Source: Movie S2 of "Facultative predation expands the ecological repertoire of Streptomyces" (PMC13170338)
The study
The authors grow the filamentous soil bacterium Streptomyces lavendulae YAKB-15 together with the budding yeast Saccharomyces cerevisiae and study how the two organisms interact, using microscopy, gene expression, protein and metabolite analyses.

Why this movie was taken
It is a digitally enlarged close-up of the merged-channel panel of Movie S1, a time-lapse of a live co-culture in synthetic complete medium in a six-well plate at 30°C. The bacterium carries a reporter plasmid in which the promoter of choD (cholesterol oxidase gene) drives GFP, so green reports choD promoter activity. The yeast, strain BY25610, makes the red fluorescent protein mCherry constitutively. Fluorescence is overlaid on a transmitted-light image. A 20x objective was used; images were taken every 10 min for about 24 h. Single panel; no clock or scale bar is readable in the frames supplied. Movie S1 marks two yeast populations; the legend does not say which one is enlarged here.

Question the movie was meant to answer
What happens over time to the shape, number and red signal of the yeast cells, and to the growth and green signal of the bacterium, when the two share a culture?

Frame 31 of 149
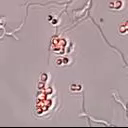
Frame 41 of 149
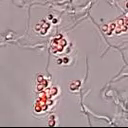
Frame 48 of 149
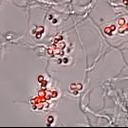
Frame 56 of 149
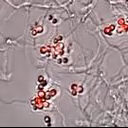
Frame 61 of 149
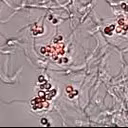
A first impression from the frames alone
ChoD reporter foci arise where hyphae had already coiled, looped or branched hours earlier. Frames show a loop in the mycelium beyond the triplet by about frames 34-43, U-shaped hyphae at the sparse side that barely change over about frames 55-72, a curled bright junction by frames 30-39 and a thick branch knot at the top by frames 26-31. GFP later appears at or very near each of these places (about frames 72-87), while straight hyphae between them stay unlabelled for longer. Inference: the promoter may switch on in older, stalled or mechanically confined hyphae, so morphology would predict reporter sites better than yeast contact. Stacked hyphae also concentrate weak GFP, and the patch beside the middle cluster does not fit this rule cleanly.

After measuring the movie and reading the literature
Green follows crowding more than coiling
In one recording of a soil bacterium growing among yeast, four named knots and loops did turn green later, but across the wider field coiled or older threads were not clearly greener than straight or younger ones once crowding was matched; crowding of the threads predicted green best, for a reason this recording cannot decide.

The claim was that choD reporter foci arise where hyphae had already coiled, looped or branched, so that shape and age predict expression better than yeast contact. Two things it needs could not be tested: GFP per hyphal volume, which requires a constitutive bacterial marker and depth, and a second culture. What could be tested field-wide came out mostly against it.

The examples are real. S2 is a crop of S1, whose green and transmitted panels are separate. All four named structures existed first and turned green at timepoints 69-76, on or beside the structure. Four hand-placed straight stretches were unlit at timepoint 85. But two other early junctions never lit, making 4 of 6, and the U-site signal is a broad blob off the thread.

Over the whole field the rule weakens. Of the 22 earliest foci that could be traced to hyphae visible at timepoint 31, 7 lay in the most tangled third and 11 in the oldest class (44% expected); another 23 of 45 could not be scored. Knots found before GFP, matched to straight hyphae for age, density and mask distance, lit 62% against 50% and 63% against 63%. Some variants leave a small tangling excess (0.60, interval 0.52-0.68), so a weak effect is not excluded. Age does not predict GFP level after matching (0.49-0.55), though older sites reached half-maximum sooner in some versions.

Crowding predicts best: 0.72-0.77 in every version, though only 10 of 22 early foci lay in the densest third. Its cause is open. Stacked hyphae would cross a clipped display threshold first. Yet dense sites also tended to reach half their own peak earlier with amplitude matched (0.57-0.70), which simple stacking does not predict; matching was imperfect.

My first draft also reported that nearness to yeast predicts GFP. That does not stand: only 24% of the dark mask was red. With yeast defined by the red channel there is no enrichment (0.40-0.57), although foci near red yeast are 15 of 45 against 18% of hyphal pixels, a biased baseline. Direct contact was not scored, so the paper's contact claim is neither confirmed nor refuted.

The paper shows patchy GFP, attributes it to contact, and does not discuss shape, age or density in the passages read. Links between clumping and production are known in Streptomyces.

Verdict: true examples; no general coil or age rule shown. One field, one recording.

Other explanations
(1) Coiling, looping or confinement predicts GFP (reader). For: 4 of 4 named sites; 4 of 4 hand-placed straight stretches dark at tp85; weak residual in some variants (0.60, 0.52-0.68; partial 0.13). Against: matched knots 63% vs 63% and 62% vs 50% with intervals spanning 0.5; 7/22 first foci in the most tangled third. A small effect cannot be excluded; about 15%.

(2) Older hyphae. For: half-max earlier before amplitude matching (0.65, 0.52-0.74) and in 1 of 4 amplitude-matched versions (0.61, 0.51-0.70). Against: GFP level AUC 0.49-0.55 after matching; long-present straight hyphae dark. About 8%.

(3) Yeast contact (paper). My earlier near-yeast result (AUC 0.70) is withdrawn: only 24% of that dark mask was red, the rest largely dense mycelium. With red-channel yeast distance there is no enrichment: 0.40 (0.34-0.47), and 0.43-0.57 in six further versions, all intervals including 0.5. For: 15/45 and 41/126 foci within 10 px of red yeast against 18% of hyphal pixels, though that baseline excludes yeast areas by construction. Mixed; contact itself was not scored, red is lost as yeast die, so this neither refutes nor confirms the paper.

(4) Examples chosen after seeing GFP: 2 other early junctions stayed dark; likely inflated the impression (about 60%).

(5) Out-of-focus fluorescence at the U site: inference from its broad shape.

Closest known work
PMC13170338 (opened): nearest, same recording; patchy choD GFP attributed to yeast contact; nothing on hyphal shape, age or density in the passages read.
PMC6694107 (opened, passages): same strain; ChoD cell-associated, made only with whole yeast cells; no spatial reporter in the passages read.
PMC6022995 (opened, passages): review linking Streptomyces clumping/pellets, cell death and differentiation to secondary metabolism; bulk cultures, other genes.
PMC6992626 (opened, passages): A. niger micro-colonies; morphology-dependent promoter-GFP, in a peripheral shell; a fungus.
PMC1249576 (not opened, abstract only).
Left as new: only a one-field description that early crowding predicts visible choD-GFP, cause unknown.

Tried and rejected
S2 colour alone: blocky chroma mixed with mCherry. Hyphal masks after tp31: dense mycelium mistaken for yeast, so loops formed later, such as the U, fall outside the field test. Near-yeast effect from the dark mask: rejected after the red-channel check. Display artefact as a settled cause: withdrawn, since amplitude-matched timing does not fit pure stacking cleanly. Negative control: random hyphae AUC 0.42-0.56, all intervals spanning 0.5. Power: the same method detects density (0.77), but intervals of about +/-0.1 leave a small tangling effect possible. Many contrasts, no multiple-testing correction.

